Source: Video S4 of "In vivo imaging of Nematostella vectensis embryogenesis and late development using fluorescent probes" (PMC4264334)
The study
The authors inject mRNA for fluorescent probes into unfertilised eggs of the sea anemone Nematostella vectensis, fertilise them, and film the living embryos to see how the probes behave during development.

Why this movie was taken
It is a second example of live imaging of dividing cells in an early embryo. No gene knockdown or drug treatment is mentioned. One channel is shown in a single panel: Lifeact-mTurquoise2 (cyan), a short peptide that binds filamentous actin, fused to a cyan fluorescent protein. Unbound probe can also give diffuse signal, so not all cyan is necessarily F-actin. The paper says dark patches in the cytoplasm of early embryos are probably yolk platelets, and that the cell surface carries microvilli. Imaging was by confocal microscopy at room temperature. The exact stage, frame interval and scale of this movie are not given, and no clock or scale bar is visible in the frames seen.

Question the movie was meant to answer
Where is the Lifeact signal in the cells of the embryo as they divide, and does its distribution or brightness change over time?

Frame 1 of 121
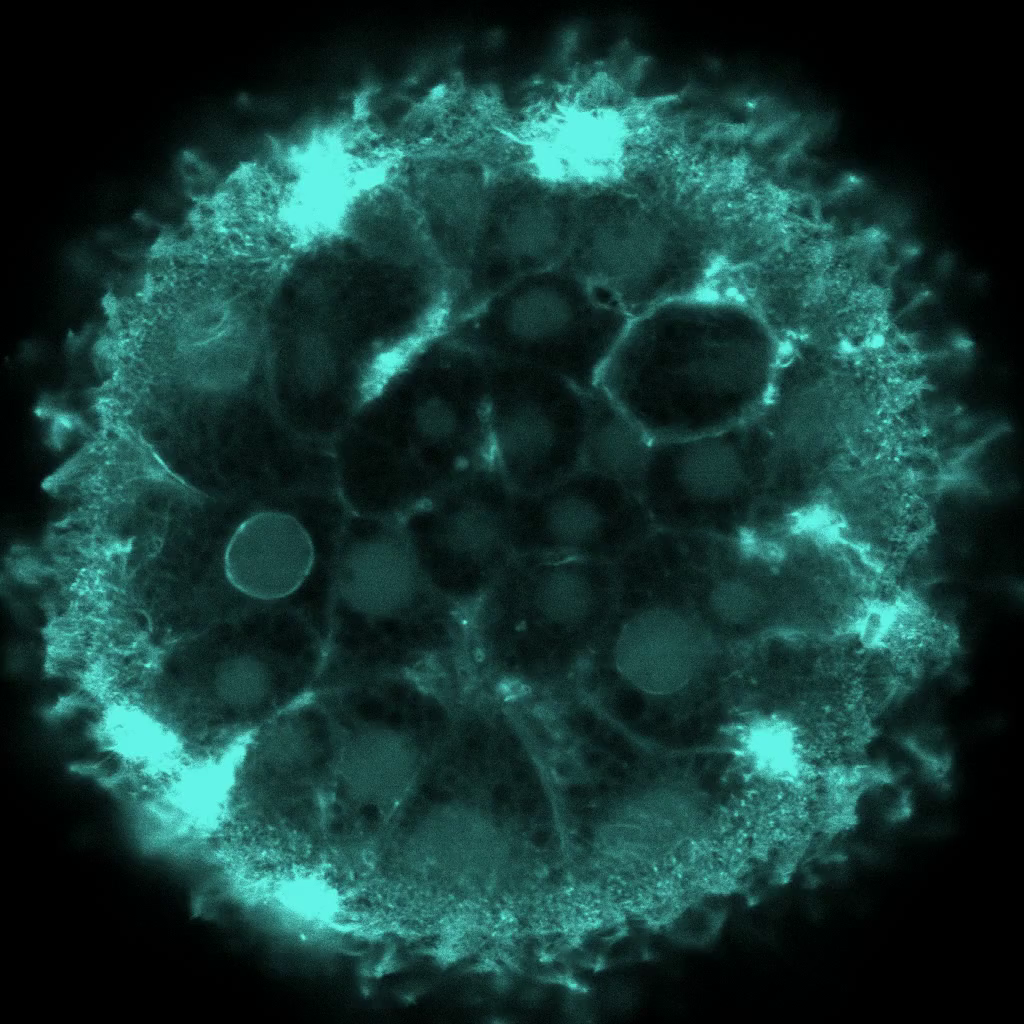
This is an early *Nematostella* embryo, a ball of large, yolk-rich cells dividing the egg's stored cytoplasm into smaller ones. Actin builds the microvilli on the outer surface, the cortex that sets each cell's shape and, in animal cells generally, the contractile ring that cuts a cell in two. Lifeact-mTurquoise2, made from injected mRNA, lets us ask how these actin pools shift through the cell cycle.

At this moment the densest F-actin is at the embryo's surface, where a shaggy microvillar coat is interrupted by very bright clumps, probably microvilli bunched at cell borders or furrows. Contacts between deeper cells carry much less, apart from a few bright strips. Small dark holes in the cytoplasm are probably yolk platelets.

The cells appear to be in different cycle states. Many hold a round nucleus filled with diffuse signal, more likely free probe than filaments. One large nucleus also has a sharp, thin rim, suggesting actin at its envelope; in starfish oocytes an actin shell forms just before the envelope breaks down, so this cell may be close to mitosis. Another cell has a bright continuous cortex and no clear nucleus, which fits mitotic rounding, although the optical section could simply miss its nucleus.

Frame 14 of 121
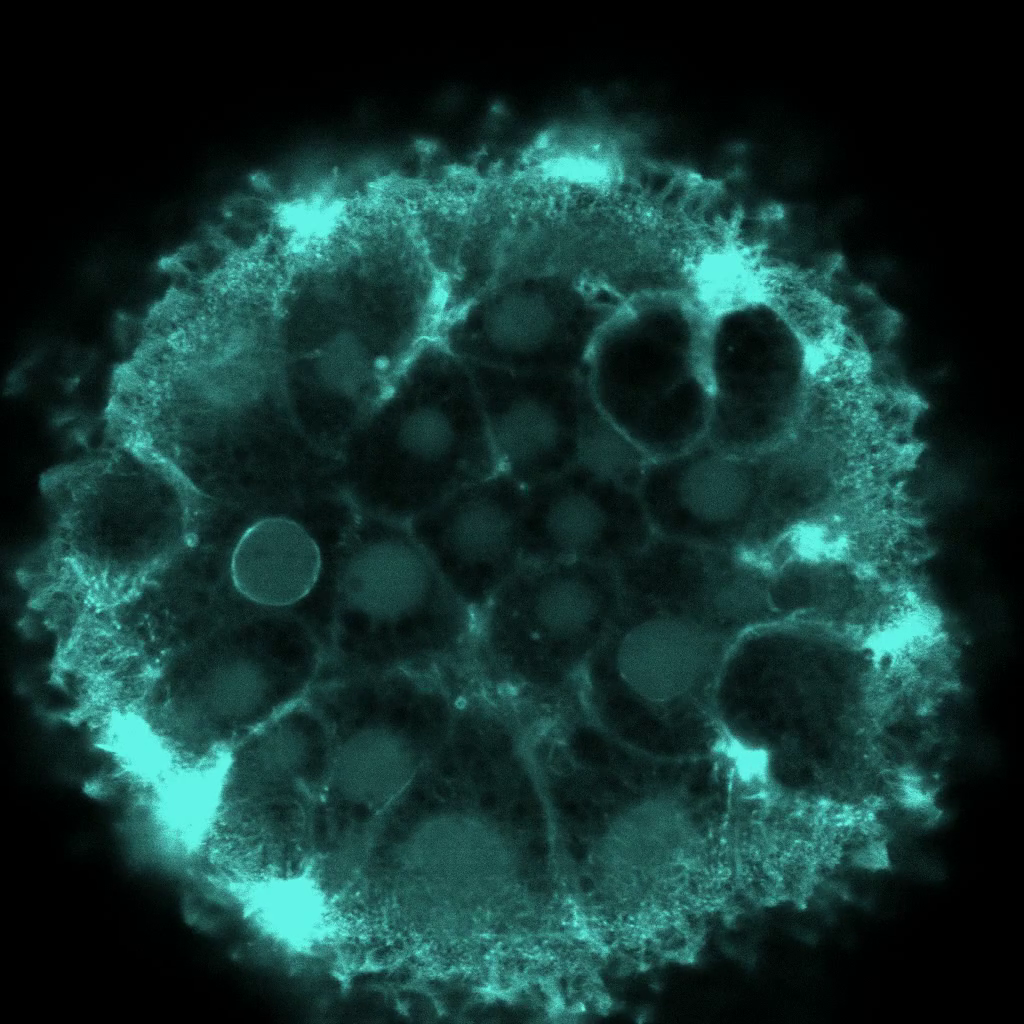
The cell suspected of mitotic rounding has now divided, confirming that reading. It first rounded further inside a continuous F-actin cortex, as expected if cortical tension rises in mitosis. Its waist then pinched in from both sides and soon separated two daughters, probably by contractile-ring constriction. Lifeact did not show a distinctly brighter ring in this section. Instead, the cortex dimmed around the daughters, while actin built up at the outer end of their new border as a tuft of bunched microvilli, supporting the idea that such clumps mark furrows. Neither daughter shows a nucleus yet.

Other cells are on their own schedules. One near the surface has become dark, round and actin-rimmed, probably entering mitosis, and another is bulging from the opposite flank. Beside the interior bright strip, one cell now shows a nucleus and its neighbour's has enlarged, suggesting recent sisters.

The actin-rimmed nucleus persisted throughout, so its rim is not an immediate sign of envelope breakdown.

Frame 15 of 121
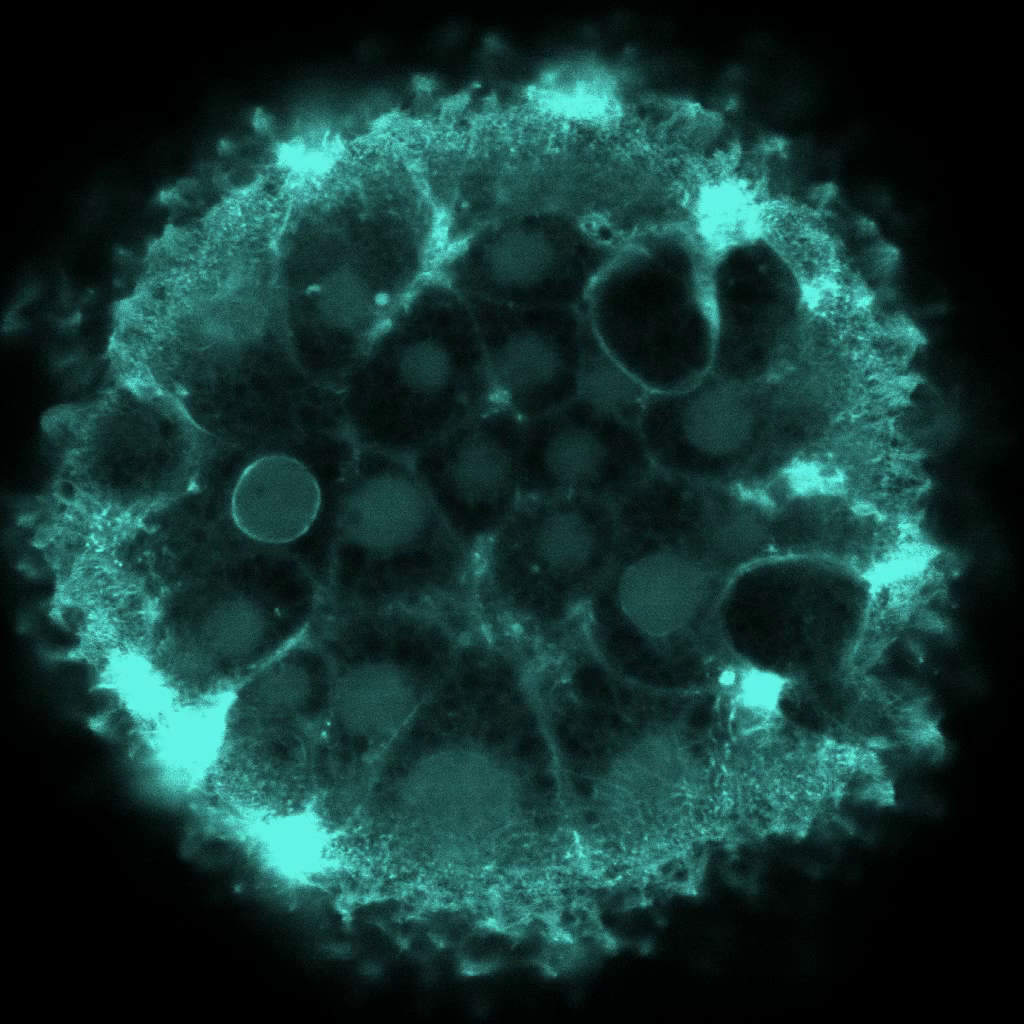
The embryo is mostly holding its state, but the mitotic candidate near the surface is now in cytokinesis. Its dark profile narrows to a waist beside the bright actin clump, and a smaller, hazier lobe lies beyond that waist, toward the surface. The larger lobe also has clear cortical actin along its outer flank. The pinch is deepest at the clump, which therefore lies in or over the furrow; a shallower bend marks the other side. The whole embryo shifted together, perhaps with a small change in the plane sectioned, so the exact depth of the furrow is uncertain.

The recent sisters remain separate and without visible nuclei, consistent with nuclei not yet having re-formed. The inner sister has a sharp F-actin cortex, continuous with the bright new border, while the other is hazier and shows less of its outline. That asymmetry weakens the earlier idea that the cortex dims after division; the section may explain some of it.

The actin-rimmed nucleus remains intact and similar in size, so its envelope has not broken down.

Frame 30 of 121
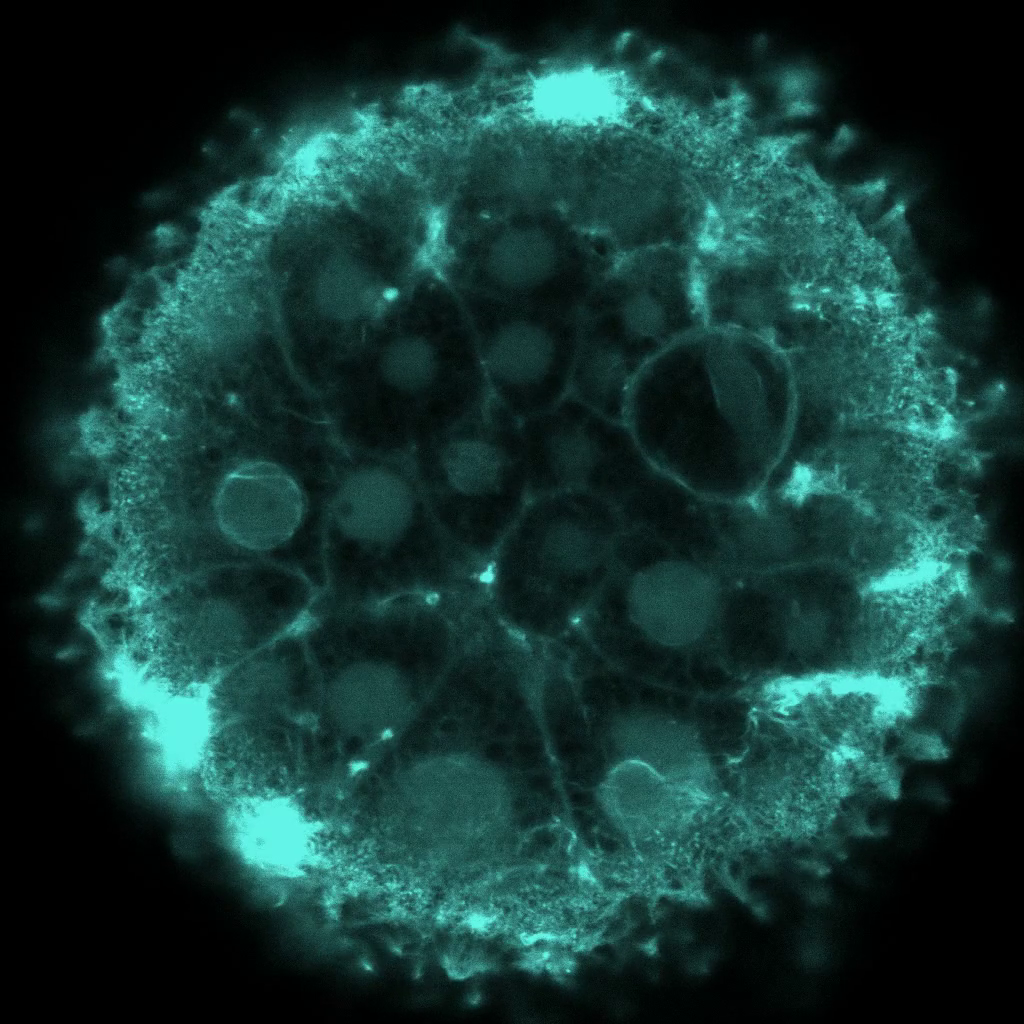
Another cell has entered mitosis beside the recent sisters. Its smooth nucleus first gained a sharp, buckled Lifeact rim, suggesting brief F-actin assembly at the envelope. The rim then faded as the nucleus became an elongated, diffuse zone, fitting envelope breakdown and probably a yolk-free spindle region holding free probe. The cell rounded as this happened, and its cortical actin is now strong. A second nucleus, near the opposite flank, has just acquired a similar buckled rim. The long-rimmed nucleus has a bright crease but remains intact, so buckling seems a better warning of breakdown than a rim alone.

The dividing surface cell finished its furrow: the clump at its waist extended into a long actin-rich border, the larger daughter's cortex faded and a faint nucleus returned. The cell bulging from the other flank also rounded up, closed a complete actin cortex around frames 17 to 20, then lost it by about frame 22. It probably divided out of this section or moved out of it, since no furrow was seen. The first sisters also lost their sharp cortices and regained small nuclei, restoring the earlier idea that cortical actin falls after division.

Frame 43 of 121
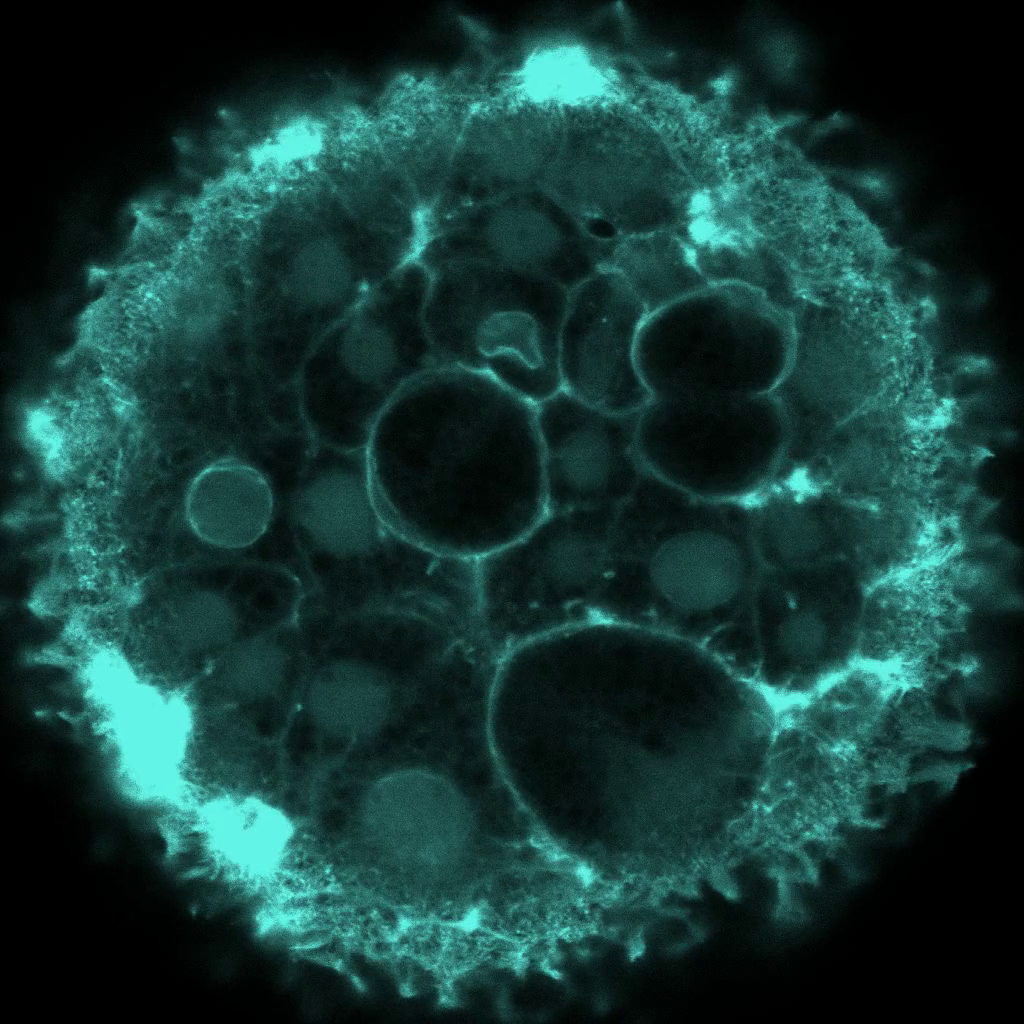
Several neighbouring cells are now running the same mitotic programme a step apart, which makes its order clear. In the central cell, a smooth nucleus crumpled into a bright, folded triangle, lost its outline to a diffuse zone, and only then did the cell round up inside a strong F-actin cortex. The large cell near the opposite flank followed the same course. Two small cells between the centre and the earlier mitotic cell are just behind: one has lost its crumpled nucleus and sharpened its cortex, while the other's nucleus is still folded. Probably an actin shell forms and collapses with the envelope, then cortical actin and myosin raise tension.

The earlier mitotic cell stayed round for much of the interval, then elongated and quickly pinched at its waist, without a ring distinctly brighter than its cortex.

The long-rimmed nucleus is still intact, so whole-nucleus crumpling, not a single crease, predicts breakdown. Bright surface clumps persist beside non-dividing cells, so they do not necessarily mark active furrows.

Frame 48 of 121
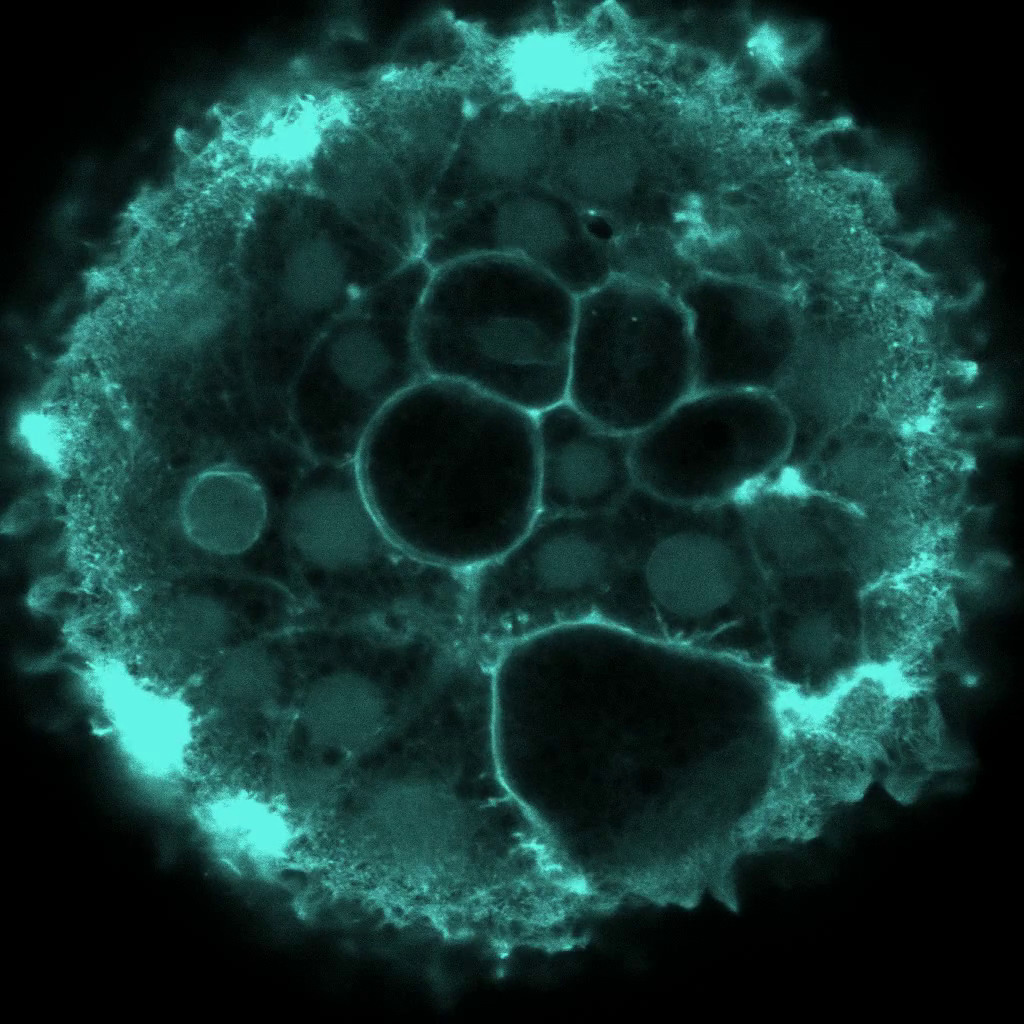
The pinching cell has finished cytokinesis. Its furrow closed almost at once, leaving a continuous actin border between two daughters, and both then relaxed from rounded lobes into flatter shapes. The daughter nearer the surface lost most of its outer cortical signal while the other kept a clearer outline, repeating the asymmetry seen in the first sisters. Neither has a visible nucleus yet.

As they flattened, the small cell beside them broadened and its cortex sharpened, so mitotic stiffening in one cell probably coincides with softening in its neighbours. The cell with the folded nucleus now follows: the folds smoothed into a lens-shaped, diffuse zone, probably the spindle region, before the cortex brightened and the cell rounded. Nuclear collapse again comes first.

The central cell stays round without elongating, probably still before anaphase. The large cell has a strong cortex but has become more angular, with fine actin spikes along its edge. The long-rimmed nucleus remains intact. The surface clump near the new daughters swelled, then shrank, although a focal shift may contribute.

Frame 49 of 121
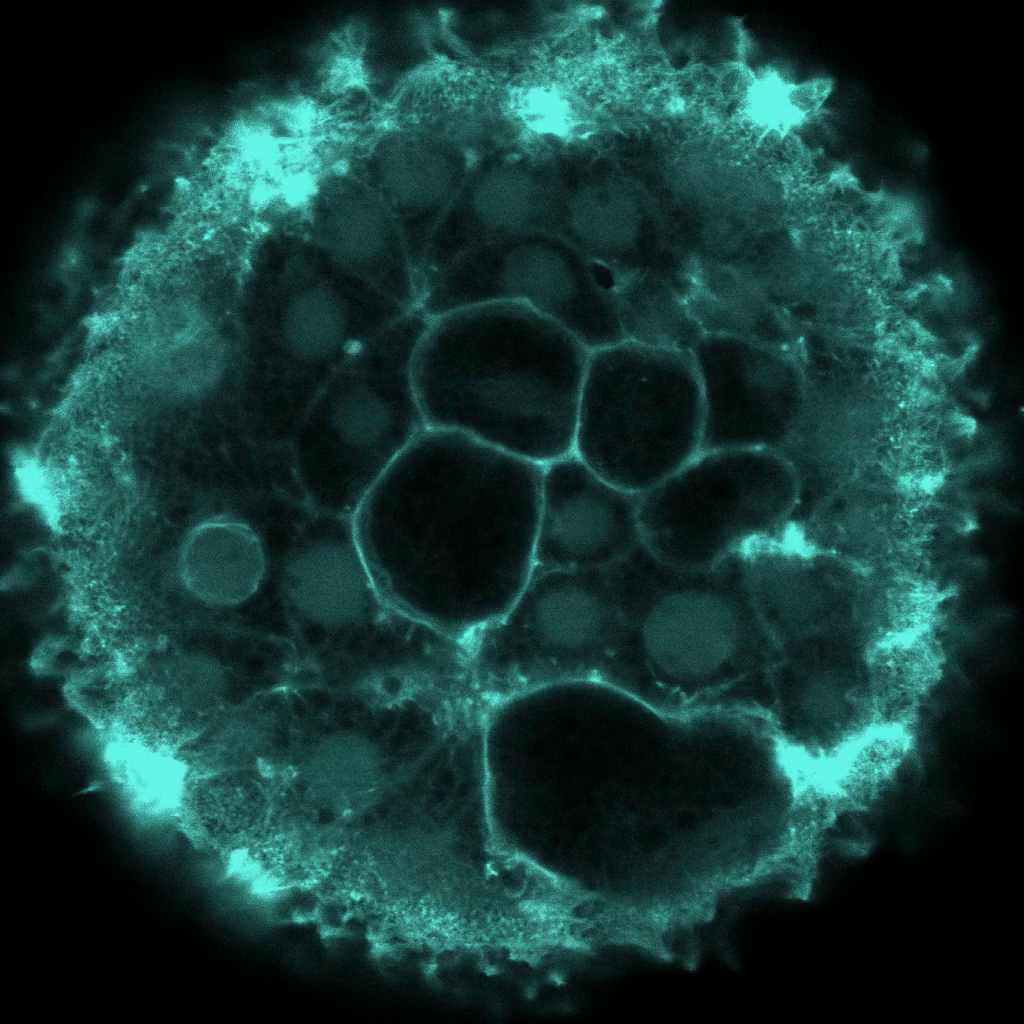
The large cell near the flank has probably begun cytokinesis. Its angular outline has become two unequal lobes, with a sharp notch on the side facing the embryo's interior and no matching notch on its outer side. A contractile ring pulling in on one side first would explain this, as one-sided furrows are common in cnidarian cleavage. However, the whole embryo has shifted, probably with a change of plane, so the far side may simply be cut differently. Lifeact again shows no distinctly brighter ring at the notch, where the cortex on one side is crisp and on the other hazy.

The clearer of the recent daughters is softening: its oval has become bean-shaped beside the bright clump and its cortex has dimmed, consistent with cortical relaxation after division. The central cell has turned from round to slightly polygonal, perhaps early elongation or pressure from neighbours. Beside it, the next mitotic cell keeps its lens-shaped, probable spindle region, with no furrow. The long-rimmed nucleus is unchanged.

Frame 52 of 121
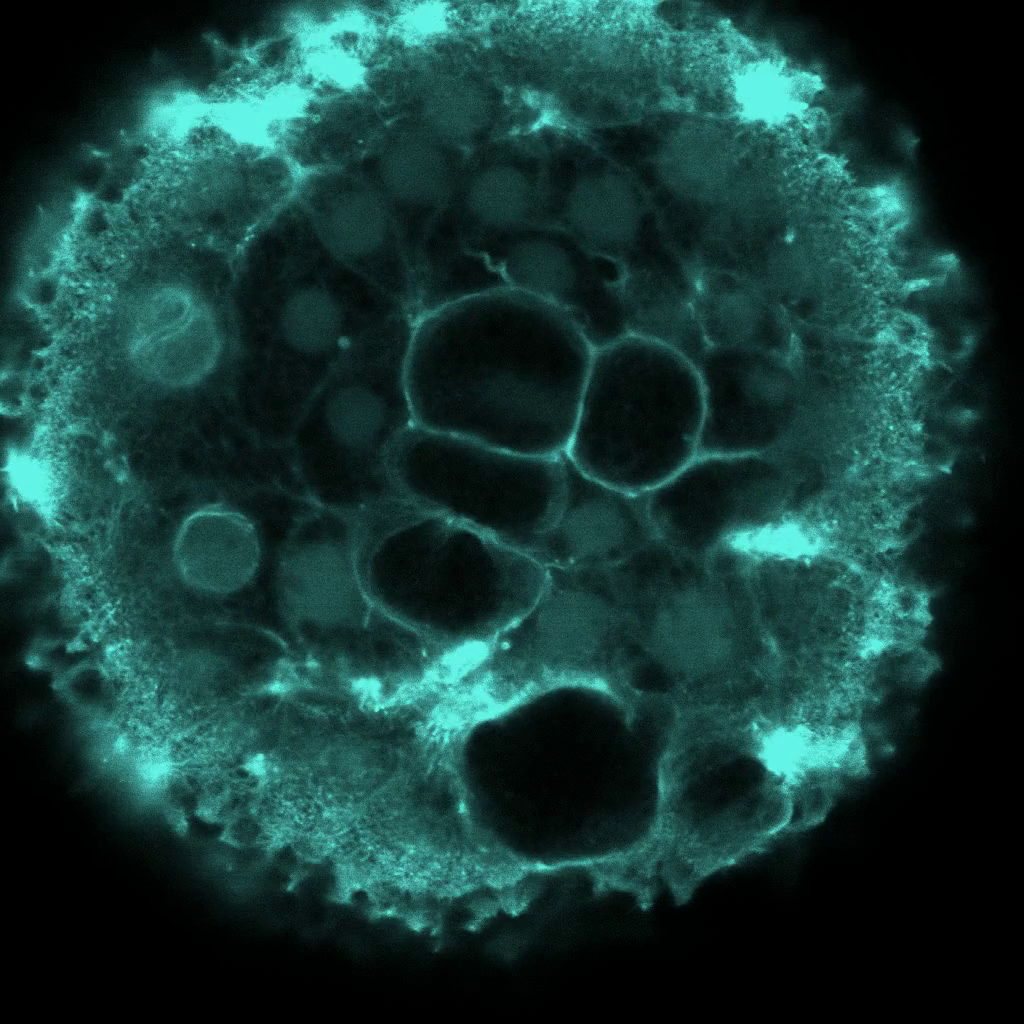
The central cell has completed cytokinesis while the large flank cell is still dividing. The central cell, whose polygonal outline probably was early elongation, pinched inward from both sides and was soon split into two flattened daughters. Their sharp cortex has already softened into a hazy rim, although the plane shift may add blur. The large cell's notch instead deepened from the embryo's interior while its outer side stayed smooth, which strengthens the one-sided furrow reading. A crisp border now cuts the larger lobe off from a small, hazy profile under the surface clump, but the section is drifting through this cell, so I cannot tell whether the furrow is complete.

Between these two cells the actin clump has spread and brightened, possibly as membrane and microvilli gather where dividing cells pull on their neighbours.

The bean-shaped daughter has lost most of its outline, whereas the small mitotic cell above it has rounded further. Near the opposite flank, a round nucleus with a bright, looping fold has come into view. A streaked patch lay at this place in the opening frames, so this is probably the same nucleus cut deeper, with folds formed long ago, and the fold alone does not announce mitosis. The long-rimmed nucleus remains intact.

